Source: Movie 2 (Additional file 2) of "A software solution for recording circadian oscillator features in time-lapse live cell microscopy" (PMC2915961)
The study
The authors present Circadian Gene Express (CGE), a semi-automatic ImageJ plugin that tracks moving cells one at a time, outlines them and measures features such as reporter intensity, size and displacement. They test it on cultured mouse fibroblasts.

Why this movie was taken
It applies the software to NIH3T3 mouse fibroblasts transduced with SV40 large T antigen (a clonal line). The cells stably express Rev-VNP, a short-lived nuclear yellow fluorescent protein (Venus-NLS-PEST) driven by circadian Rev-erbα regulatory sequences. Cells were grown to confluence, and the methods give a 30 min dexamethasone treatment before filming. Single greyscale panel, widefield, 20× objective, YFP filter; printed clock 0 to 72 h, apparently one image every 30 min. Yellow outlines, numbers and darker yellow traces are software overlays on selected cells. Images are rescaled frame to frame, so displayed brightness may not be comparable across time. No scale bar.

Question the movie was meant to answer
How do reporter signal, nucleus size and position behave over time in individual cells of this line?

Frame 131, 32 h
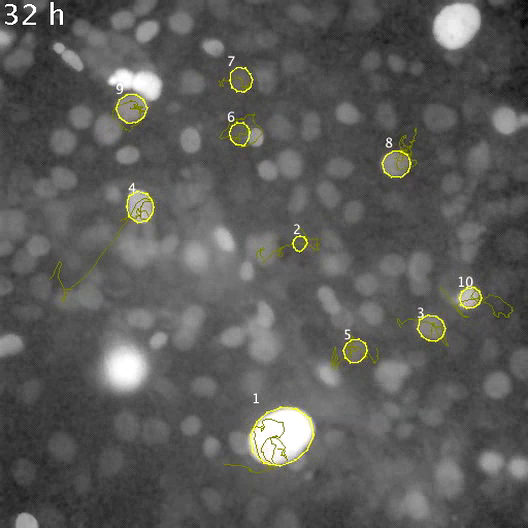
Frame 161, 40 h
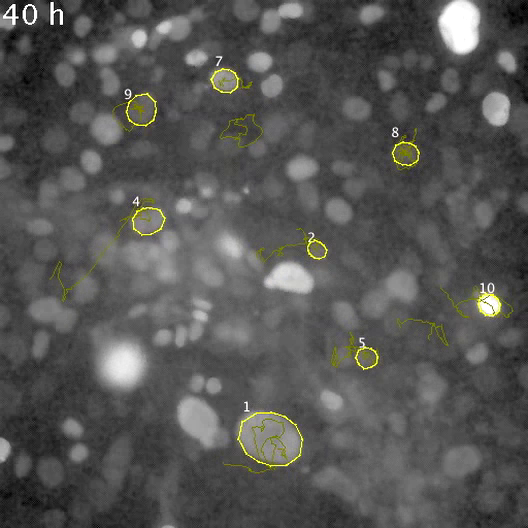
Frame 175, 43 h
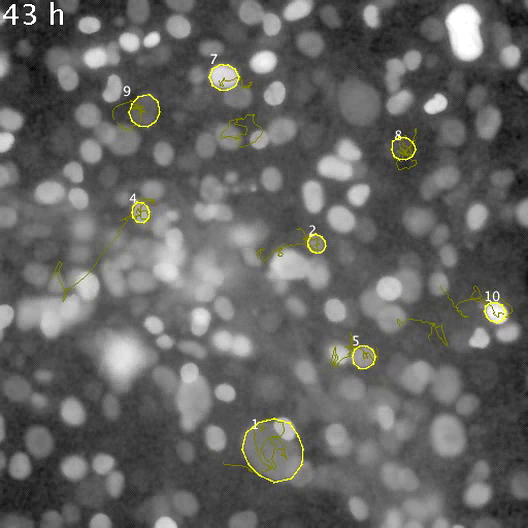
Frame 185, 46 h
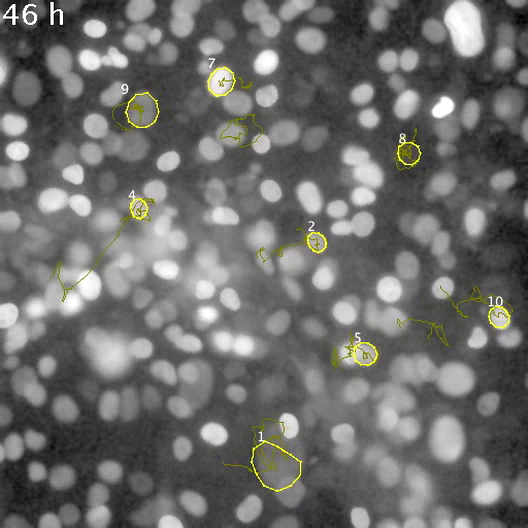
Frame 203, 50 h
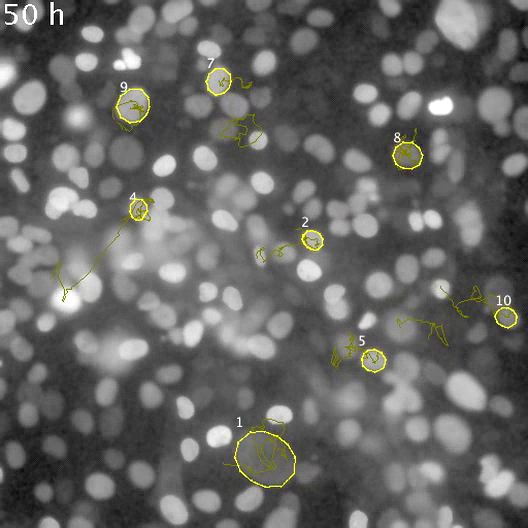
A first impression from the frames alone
Large nuclei carry the reporter while the rest of the layer is in its trough. Seen: in the second trough (about 30-40 h) the brightest nuclei include cell 1, the far giant, the half-moon nucleus and the large nucleus beside cell 1. In the third trough (about 57-63 h) they include cell 1 and a large round nucleus beyond cell 7 that the notes did not follow; it is very bright at 57-65 h and dimmer by 69 h. Five large nuclei are more than the two behind the summary's low-confidence size link. Inference: large, probably polyploid nuclei may run late because of gene dosage, a larger volume to fill with PER/CRY, or freedom from resetting at division. Counterexamples: in the first trough the bright cells (cell 10, the pair between cells 1 and 4) are ordinary in size; sister nuclei between cells 8 and 10 and cell 8 also peak late; large bright nuclei are easiest to notice.

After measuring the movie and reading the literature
A few giant nuclei glow off-beat; trend unproven
A few giant nuclei in this cell layer light their daily-clock reporter while most neighbours are dark or only starting to brighten, but moderately large nuclei showed no detectable delay, and the paper itself already reported a tentative size link.

In this confluent layer of SV40-T fibroblasts the Rev-erb-alpha reporter rises and falls together, peaking near 22.5 and 47.5 h with troughs near 37 and 61.5 h. The first reader saw large nuclei glowing through the troughs and suspected that big, probably polyploid cells run late.

Three of the five named nuclei do shine in a trough. Cell 1, five times ordinary area, peaks near 31 and 60 h, and the authors' plotted trace agrees, so rescaling did not create it. The far giant is brightest through 36-46 h and the edge nucleus through 56-66 h. The other two, the half-moon and the nucleus beside cell 1, appear around 36 h and peak near 41 h, on the layer's rise. They are off-phase, but one peak cannot say early or late.

Does size matter generally? Looking for bright nuclei in a trough selects off-phase cells. I enrolled nuclei at the layer's peaks instead and followed them down. Eleven and twelve nuclei above 900 px peaked at 23.5 and 48 h, against 22.5 and 48 h for 87 and 110 ordinary ones. The test found cell 1's delay, but it is imprecise: the ranges for the peak difference run from -2.5 to +4.0 h and -2.0 to +2.25 h, so the paper's 2 h period effect is not ruled out. Late-brightness ratios also lean higher in large nuclei, not significantly, and Movie 1 shows weak correlations of area with late brightness (p=0.042 and 0.033, uncorrected).

Other cases point away from a rule. Two nuclei of 1258 and 1314 px keep near the layer's time, ordinary-sized cell 10 peaks near 39 h, and in Movie 1 a nucleus of about 1300-1450 px peaks with its layer.

A narrower pattern survives. Four of four giants above 1500 px with a judgeable later peak are off-phase in Movie 2. Only one shows two clean peaks, two were noticed because of their odd timing, the far giant later crumples, and another early giant could not be followed.

Cause is untested. No DNA content is available and I did not score divisions; non-division is a serious candidate, because dividing NIH3T3 cells have shorter circadian periods.

The idea is already in the source paper: 27.5 h above 1500 px2 against 25.5 h below 600 px2, phase 'might also be delayed', larger datasets requested. I judge ordinary phase scatter plus selection the likeliest account, about 60%, as inference.

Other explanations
1. Giants have a longer period or later phase: about 25%. For: the 4 of 4 above; cell 1's 29-30 h spacing; the paper's 27.5 v 25.5 h. Against: 1 of 4 is followed through two clean peaks; a 41 h peak is either 6-7 h early or about 18 h late; two were noticed because they were bright off-phase. A census of objects >1400 px returned cell 1, far giant and beside-1, plus a nucleus near (120,117) seen only at 3-5 h, which shared the layer's initial high signal and could not be followed to a later peak, and a blurred, out-of-focus ball not judged. L210 was missed by its shape filter, so the census is incomplete. Movie 1's nucleus A is in phase.
2. Not dividing, rather than size: could underlie rival 1. PMC4299496 reports circadian periods several hours shorter in dividing than non-dividing NIH3T3 cells. I did not score divisions, so untested.
3. Stress, dying, or moving between focal planes: about 15% as the main cause. Far giant crumples after about 54 h; half-moon, beside-1 and L210 are irregular with no trackable earlier history.
4. Display rescaling alone: rejected for cell 1, whose plotted trace in the paper has the same peaks; for the others, within-frame contrast against neighbours argues against it but raw images are unavailable.
Gene dosage, PER/CRY volume and polyploidy are all untested: no DNA dye, no ploidy measure.

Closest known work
Nearest: PMC2915961, the source (opened): same cells and same proposed link of size to period and phase, from a few chosen cells. Left as new: three or four more off-phase large nuclei it does not plot, and an imprecise whole-field comparison that finds no trend.
PMC4299496 (passages opened): NIH3T3 Rev-Erb-alpha-YFP; dividing cells have shorter periods than non-dividing; nuclear size used as a cell-cycle read-out; nothing on giant or polyploid nuclei in the passages read.
PMC7957410 (passages opened): clock transcript counts, including Nr1d1, scale with cell area; abundance, not period.
PMC7289596 (opened, keyword search for size and ploidy found no match): heritable period differences among clonal cells.
PMC5740157 (abstract opening only): Period loss changes hepatocyte polyploidy, the reverse direction.
PMC3315561 (abstract opening only): single-fibroblast period noise.

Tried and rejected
Per-frame brightness ranking: biased because dim large nuclei vanish and bright ones bloom. Linked-track peaks v area: no relation (main rho -0.07, n=46; 0.11, n=85; Movie 1 0.13, n=49; 0.10, n=87), few large tracks. Display gain from pixel noise: failed, too quantised. Long template tracks backward from half-moon, beside-1, L210, L110 and L500 jump to neighbours; used only over visible stretches. The '1559 px, 37 h' entry in a check is a triangular blurred body, possibly overlapping nuclei, and probably a swap onto cell 10; it is kept in the group statistics but not counted as a giant. First whole-field script returned nothing, rerun as a check. Automatic giant census: incomplete.

